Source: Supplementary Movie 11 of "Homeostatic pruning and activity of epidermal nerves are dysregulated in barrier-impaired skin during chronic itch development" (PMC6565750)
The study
The authors image the ear skin of living, anaesthetised mice to see how sensory nerve endings in the epidermis and the tight junctions between keratinocytes are arranged and change over time, in normal mice and in Spade mice. Spade mice carry a homozygous Jak1 point mutation that impairs the epidermal barrier; they are used as a model of atopic dermatitis and chronic itch.

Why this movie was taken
It is a close-up of a small epidermal region in a Spade mouse, to compare with similar recordings from control mice. Red is Nav1.8-tdTomato, marking sensory nerve fibres. Green is ZO-1-Venus, a tagged tight junction protein that outlines keratinocyte tight junctions. Single panel, intravital confocal, shown as a 3D rendering in a white box; projection depth 20 µm. Scale bar 5 µm. The printed clock (h:mm:ss) runs from 0:00:00 to 3:50:00; about 24 distinct frames suggest roughly 10 min between stacks. The mouse's exact age and lesion score are not stated for this movie.

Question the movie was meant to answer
How do the nerve fibres and the ZO-1-Venus signal change over these hours, and is there any relation between them in place or time?

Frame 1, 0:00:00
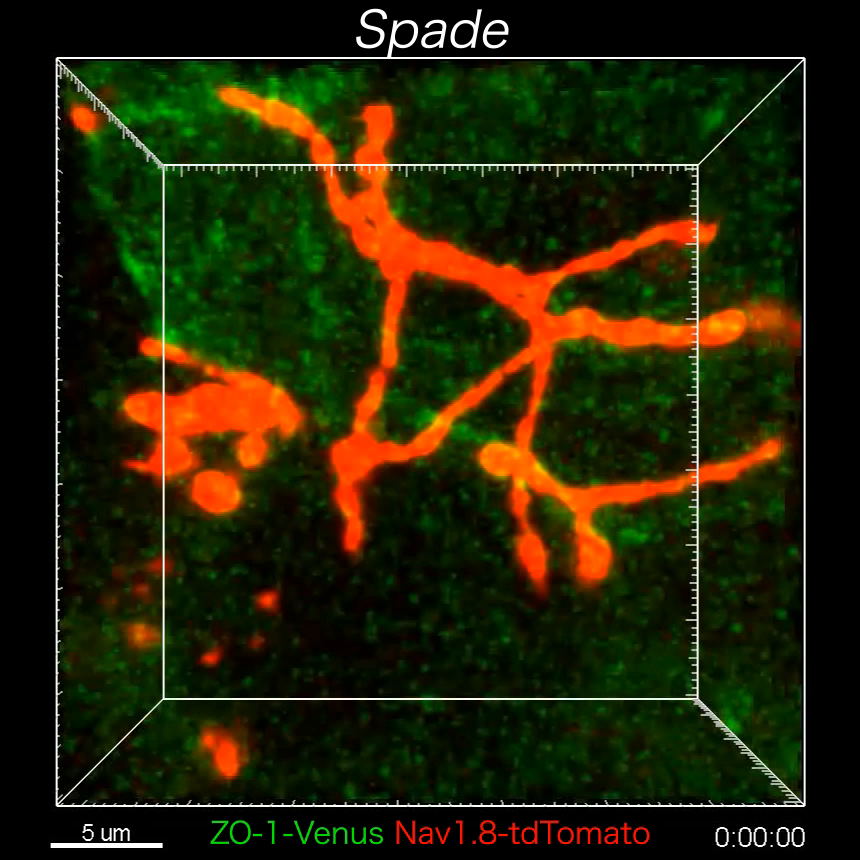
Sensory axons and the keratinocytes they run between share this small volume of living epidermis. Nav1.8-tdTomato fills fibres that are largely nociceptors and itch-sensing neurons, with cell bodies in the dorsal root or cranial sensory ganglia. ZO-1-Venus marks the scaffold of tight junctions, which in mammalian epidermis seal the second granular layer. Keratinocytes move outward and are shed, so junctions are replaced edge by edge as cells cross the barrier (PMC5127639). In healthy skin, nerve endings are usually trimmed at these junctions (PMC11915750). The Spade Jak1 mutation impairs the barrier, and the recording asks whether endings and junctions still change in step.

At the start, one arbor dominates: a thick process divides into thinner, slightly beaded branches, several ending in swollen tips. Its branches are only several micrometres apart, so it probably spans just one or two flattened granular keratinocytes. A bulky nerve profile and small separate pieces lie beside it; these could be fragments of an axon or parts of fibres continuing out of the volume. ZO-1-Venus is mostly weak and diffuse. A faint linear band at one edge meets a bright corner beside the bulky profile, and a short patch touches the inner diagonal branch, in line with the oblique branch beyond it; no complete cell outline is visible. That overlap may be only projected, and one frame cannot distinguish growth from retraction.

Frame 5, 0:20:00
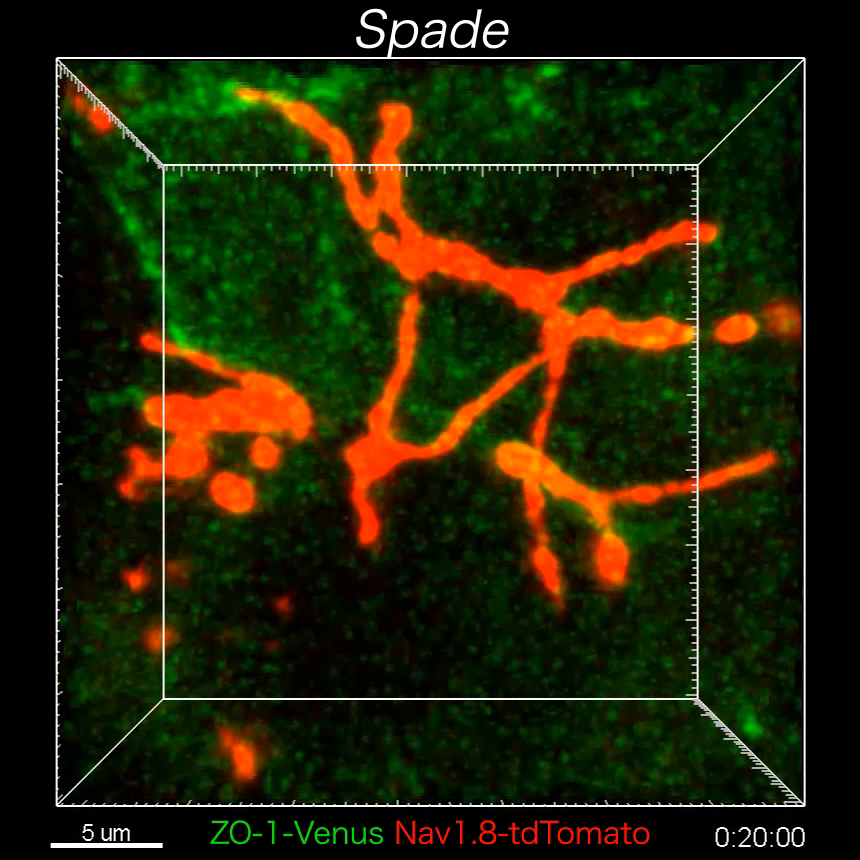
The sensory arbor is beginning to lose continuity along some of its branches while most of its architecture holds. One side branch, continuous at the start, pinches off its swollen end within 10 minutes; the end piece stays almost in place and the gap persists at 20 minutes. By then narrow gaps also separate the trunk from one descending branch and from one of its paired upper limbs. Losing contact while the distal piece stays put suggests local constriction or breakage, as in pruning, rather than retraction from the tip. A bridge too thin to detect could still connect the pieces, especially at the two newest gaps.

The arbor also grows: the long lower branch, running down from the swelling on the oblique branch, pushes its tip out by about 1 µm as it thins behind its terminal bead. Pruning and extension therefore proceed together in neighbouring branches.

ZO-1-Venus shows no distinct new junction at the breaks. The patch touching the inner diagonal dims by roughly half without any change in the branch beneath it, while the linear edge band persists. Nothing yet ties the breaks to tight junctions.

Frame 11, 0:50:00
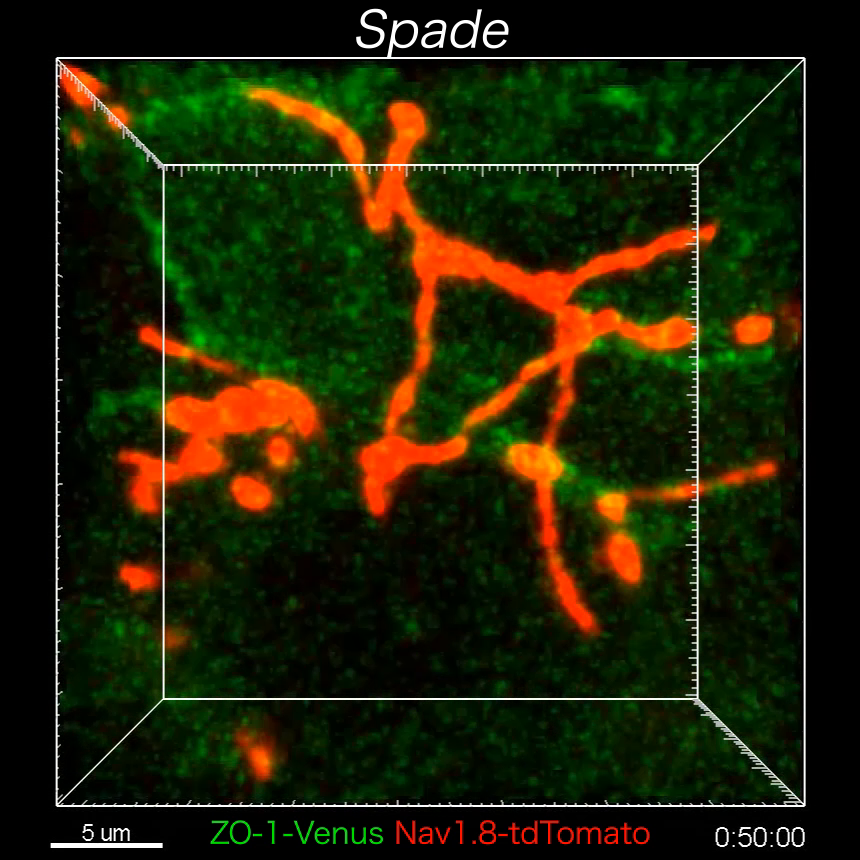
Pruning is now spreading through the arbor, and ZO-1-Venus sharpens along the line of one broken branch. By 0:30 the oblique branch has lost its middle, leaving its swelling over the long lower branch and a forked remnant beyond; by 0:50 the fork has divided too. From 0:30 ZO-1 forms a streak along the lost stretch, through the swelling and on to the inner diagonal. There a spot of overlap precedes a new constriction or break at 0:50. Another ZO-1 band appears below the branch that lost its swollen end earlier.

This is the first spatial link between junctions and breaks. Keratinocytes are probably strengthening a border that the oblique branch had followed lengthwise, but whether the junction severs the fibre or fills space it vacates is unresolved, and depth overlap remains possible.

Remodelling is not all loss: the long lower branch extends a further 1.5 µm or so, while the spur below the lower node shortens by about as much. The trunk's descending branch is continuous again, so that gap was not a lasting break. The upper limb that parted from the trunk stays detached there; its stub is drawn into the trunk, and its cut base rests against the neighbouring limb.

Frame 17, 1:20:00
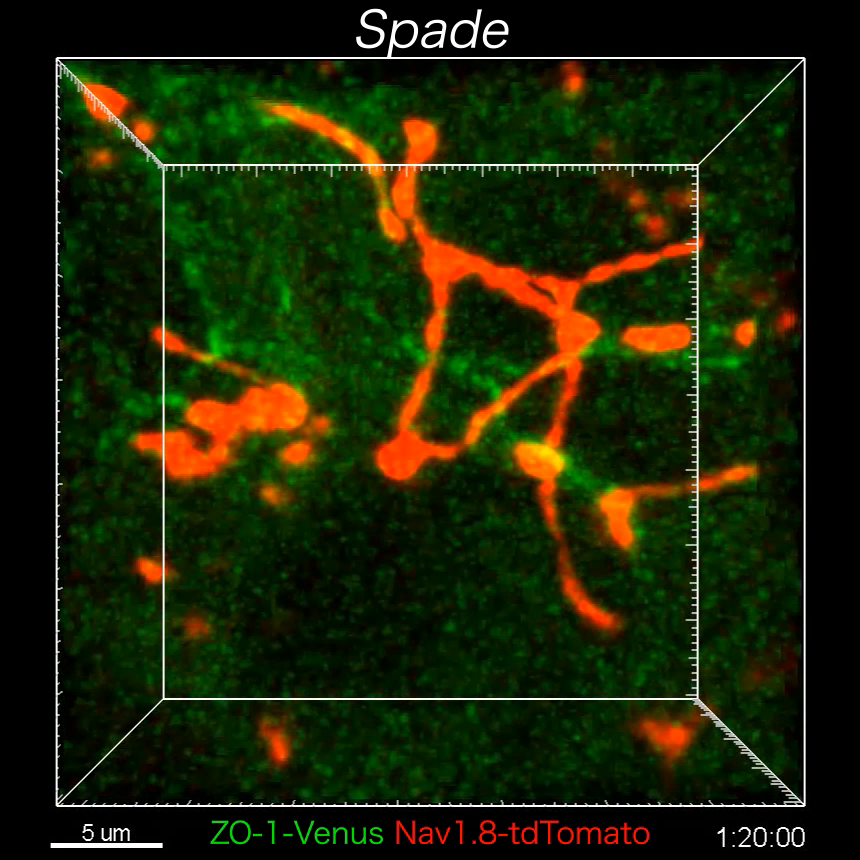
The arbor keeps pruning, now one segment nearer the trunk. The side branch that first lost its swollen end narrows at its base by 1:10 and is severed by 1:20, leaving a rod-shaped piece lined up between the node and the old fragment. A ZO-1 band alongside predates this second cut, so the junction may help define where the branch breaks, although projection could still align them. Stepwise severing fits local axon degeneration or mechanical pinching better than retraction of an intact tip.

Not every constriction is final. The trunk's descending branch thins or breaks at 1:10 and looks continuous again at 1:20. The inner diagonal and the divided fork have also rejoined, so those 0:50 breaks were reversible or only too thin to detect.

Elsewhere, endings withdraw: the spur below the lower node and the fork's lower limb each shorten by roughly 1–2 µm. The oblique branch's swelling persists within its ZO-1 streak, which is strongest around 1:00. The same streak still crosses the inner diagonal where that branch recovered, so axon and junction can share a site without lasting loss.

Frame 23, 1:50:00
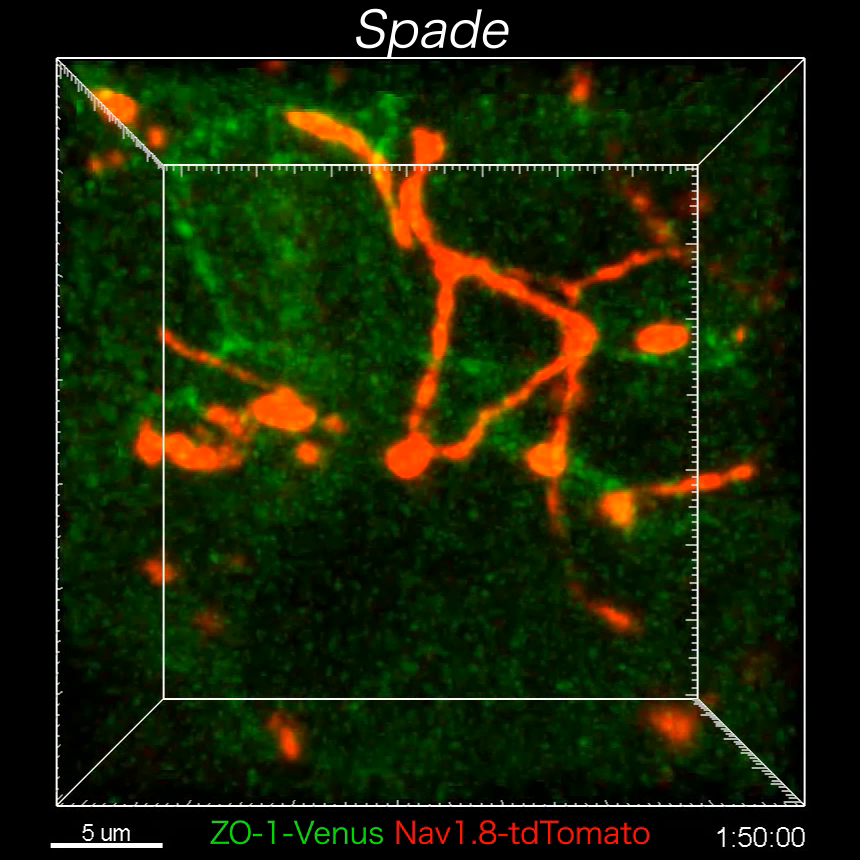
The arbor's thinner stretches fade together rather than one branch being clearly cut. The long lower branch thins at 1:30 and loses its visible middle by 1:40, leaving a dimmer terminal piece almost in place at 1:50. The outer upper limb and a parallel strand of trunk near the node dim over the same frames, while the diffuse ZO-1-Venus haze is stronger than at the start. Simultaneous dimming in several branches could mean a small depth shift or fibres thinned below detection, so pruning of the lower branch is not established. No distinct ZO-1 band lies in its gap; the nearest streak passes a few micrometres closer to the node.

The severed side-branch pieces change more decisively. The rod shortens by nearly a third into an oval and the older fragment beyond it shrinks, consistent with membrane rounding up and debris being cleared by keratinocytes or resident phagocytes, though no uptake is visible. The bulky nerve profile also divides into smaller pieces.

The linear ZO-1 band far from these breaks, weakest at 1:30–1:40, sharpens again by 1:50, so its visibility also varies away from dying branches.

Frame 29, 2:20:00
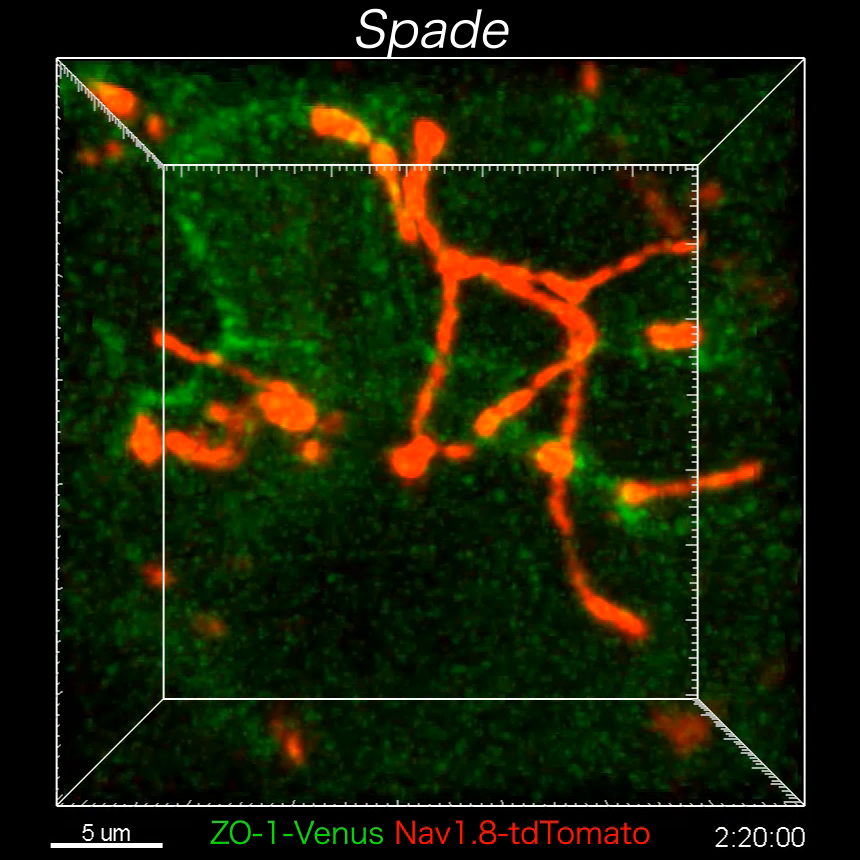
The arbor's inner diagonal branch parts while the stretches that had dimmed return. The diagonal is continuous but thin and beaded at 2:10; by 2:20 it has separated, leaving a stub on the lower swollen node and a rounded end on the upper piece. That end lies beside the ZO-1 streak running to the oblique branch's swelling, on the branch that constricted near ZO-1 at 0:50. A junction already present before the cut suggests keratinocytes may pinch the axon there, though this break could also prove reversible and depth is unresolved.

The long lower branch and the outer upper limb, with its parallel strand, are continuous from 2:00 onward. Their return without visible regrowth from a stump favours temporary thinning or poor detection over cutting and repair. The severed rod stays isolated and the tiny fragment beyond it disappears, fitting debris clearance.

The distant ZO-1 band now ends in a clear corner with two further arms, one reaching the bulky nerve profile. A faint second line begins to show roughly parallel to the band, probably another keratinocyte border coming into view or assembling, so junction remodelling continues away from the break too.

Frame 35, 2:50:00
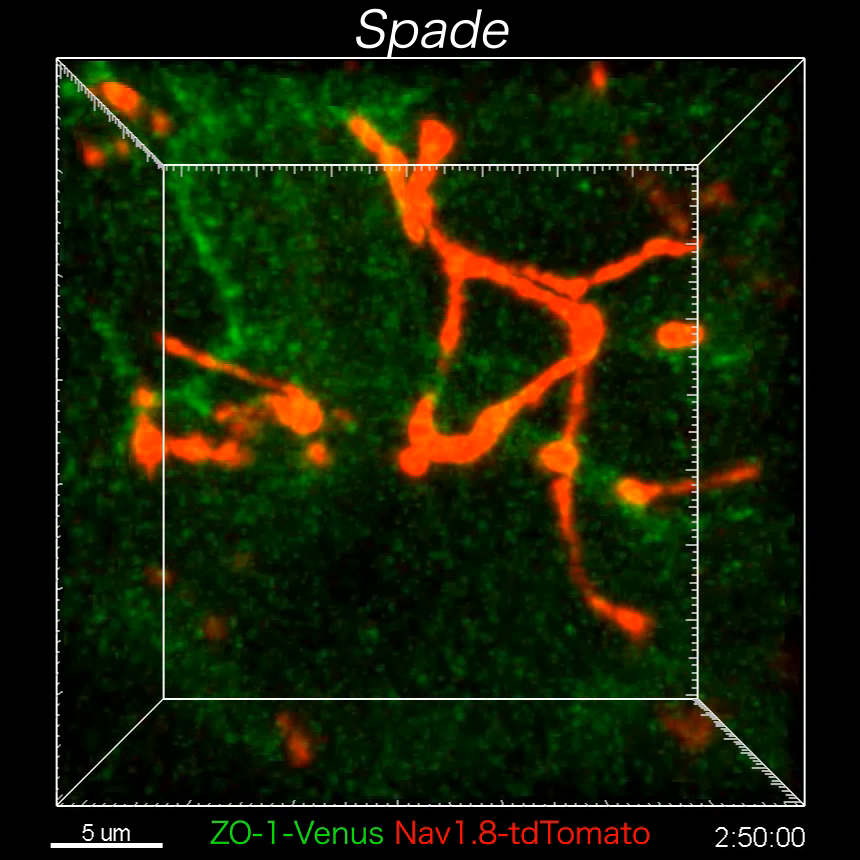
The arbor regains one route to its lower swollen node while its other route fails. The inner diagonal, parted at 2:20, is continuous again by 2:30, so that break was reversible, or only a stretch too thin to detect, and does not support lasting severing by the junction. The diagonal then forms a bulge at 2:40, and by 2:50 it and its link to the node are thick. Axoplasm and membrane are probably being redistributed along it, though regrowth across a real gap is possible.

The trunk's descending branch narrows midway from 2:30 and by 2:50 is nearly or fully interrupted above a swollen remnant joined to the node. ZO-1-Venus is faint there, with no distinct band preceding the constriction, so neurite instability may suffice. The upper limb that lost its trunk contact early withdraws its tip about 2 µm.

The ZO-1 streak through the oblique branch's swelling weakens but remains, and the lower branch it crosses stays continuous. Away from the arbor, the second ZO-1 line becomes distinct beside the distant band, joined to it through the corner at the bulky profile. In control epidermis, replacement junction polygons arise linked to the old ones at their corners (PMC5127639), so keratinocytes here are probably exchanging one border for another.

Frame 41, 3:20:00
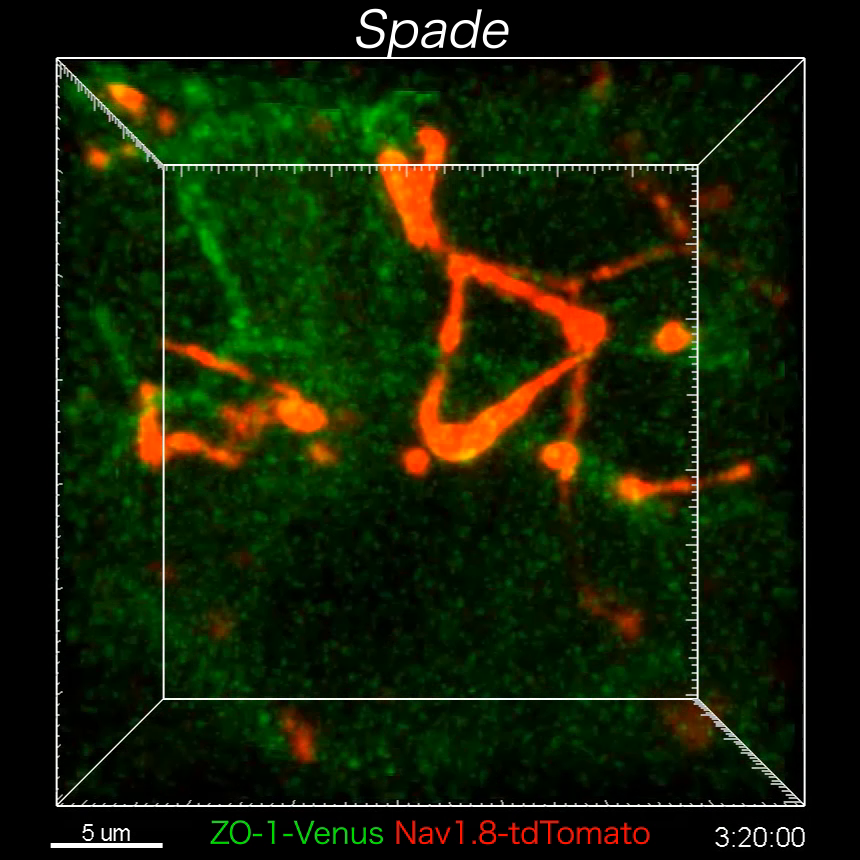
ZO-1-Venus flares on the arbor at 3:10 without cutting the fibre beneath it. A compact accumulation about 3 µm long, far brighter than any other on these fibres, covers the bend where the trunk's descending branch meets the thick diagonal. By 3:20 only a small remnant is left, and the bend is continuous and still thick. The descending branch, faintly bridged at 3:00 after its interruption, now runs into the bend as a smooth loop. Keratinocytes probably built and dismantled a brief junctional contact against the axon, but contact alone did not prune it; one frame cannot show how long the contact lasted, and depth overlap remains possible.

Beside the flare, the swollen end of the node, still attached at 3:00, is a separate round bead at 3:10 and 3:20. Its neck lies at the edge of the accumulation, so the junction may have helped pinch off this side swelling, although the 10-minute spacing cannot show which came first.

The detached upper limb withdraws a further 2 µm or so and thickens against its neighbour, probably taking up retracted membrane, as ZO-1 gathers just beyond its tip. The long lower branch and outer upper limb dim without nearby ZO-1 bands; earlier recoveries argue against calling them lost. The second ZO-1 line near the distant band persists.

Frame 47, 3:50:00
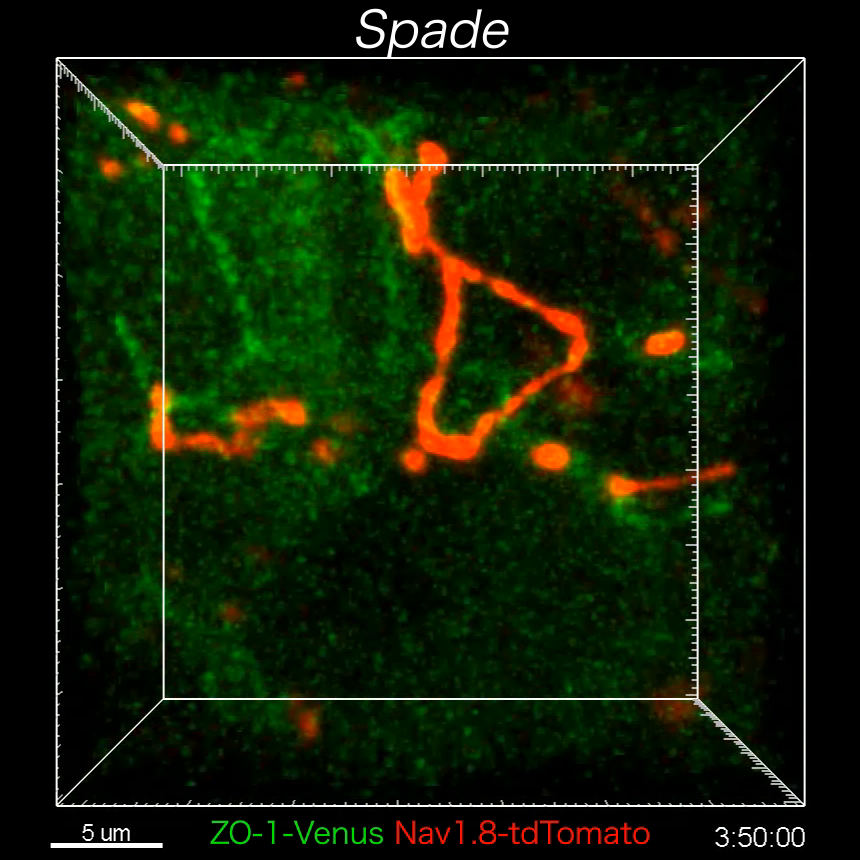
The arbor is reduced to a thinner, continuous loop as its outer branches drop out. The bend that carried the ZO-1 flare at 3:10 is still whole 40 minutes later, so that contact did not lead to delayed pruning there. The outer upper limb and the lowest stretch of the long branch nearly vanish by 3:30. The link from the outer node to the swelling along that branch weakens by 3:40 and is gone at 3:50, leaving the swelling isolated. The node and lower bend slim, probably as axoplasm drains or redistributes. Because a fibre beside the separate nerve profile also fades by 3:30, a small depth shift could explain part of this loss.

The ZO-1 streak still runs from near the bend past the swelling to the forked remnant. It has lain across this branch since 0:30, so the link held for about three hours beside it; the junction may weaken the branch slowly, but its arrival did not trigger the loss. The bead that separated at 3:10 remains rounded but almost touches the bend, so a fine connection cannot be excluded.

Over the recording, pruning and junction remodelling sometimes coincide, but many breaks reverse or lack a nearby band, and the brightest ZO-1 contact spares its fibre. Cause, and any effect of Spade, remain unresolved from this recording alone.

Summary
Sensory axons run between keratinocytes that continually renew the tight-junction barrier. Over 3 h 50 min this arbor lost much of its reach, mainly by breaking within branches. An outer side branch lost its swollen end by 0:10 and was cut again nearer the trunk by 1:20; an upper limb parted from the trunk by 0:20; an oblique branch lost its middle by 0:30. By 3:50 a swelling on the long lower branch was isolated and its distal stretch no longer visible.

Some tips withdrew, one upper limb by several micrometres, while the long lower branch first grew about 2.5 µm by 0:50. Apparent breaks in the trunk's descending branch, the inner diagonal and the long lower branch reversed at least once, leaving a thin continuous loop.

ZO-1-Venus stayed mostly weak and diffuse. A streak sharpened by 0:30 along the lost oblique branch and persisted; a band with a corner lay away from the arbor and gained a parallel second line after 2:00, probably junction turnover. At 3:10 a transient accumulation about 3 µm long covered the bend of the loop, and the fibre there was not pruned.

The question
The movie answers partly. Fibres prune, extend, retract, reconnect and thin, while ZO-1-Venus forms lasting borders and one brief, bright spot. A relation in place is suggested along the oblique branch from 0:30, beside the side branch cut at 1:20, and on the diagonal, which parted near the streak at 2:20. But the diagonal recovered, the long branch crossed the same streak for about three hours before its link vanished, and other segments faded without a band.

The clearest event is the 3:10 accumulation: it nearly vanished by 3:20 and the bend stayed continuous to 3:50. A small side bead separated at its edge, so local pinching there is possible. In the paper's control close-up, a ZO-1 spot appears at 2:24–2:30 on a loop that breaks into rounded pieces at that time. This contrast fits reports that trimming at junctions is disrupted in dermatitis-model mice (PMC11915750), but single examples, 10-minute sampling and uncertain depth cannot establish a Spade defect.

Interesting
ZO-1 can gather on a fibre and leave it intact. Spade axons may resist the contact, or the junction may fail to complete or tighten. The sparing is clear; the reason is unknown. Imaging every minute with a claudin or actin reporter, in many control and Spade sites, would distinguish these.

Severed pieces persist: the rod remains from 1:20 to 3:50 while a tiny fragment disappears by 2:20. Clearance may depend on fragment size or local uptake; in adult zebrafish skin, Langerhans cells engulf most axon debris (PMC10110399). Persistence is clear, though hidden connections are possible. Membrane labelling of keratinocytes and Langerhans cells, with electron microscopy, would test this.

Gaps reverse within 10–30 minutes, and the diagonal then thickens by 2:50. Axons may survive severe constriction and refill with axoplasm, although several branches dimmed together around 1:40, so depth explains some gaps. Recovery is fairly certain; true breakage is not. Faster imaging with a membrane reporter, or photobleaching across a narrowing, would reveal continuity.

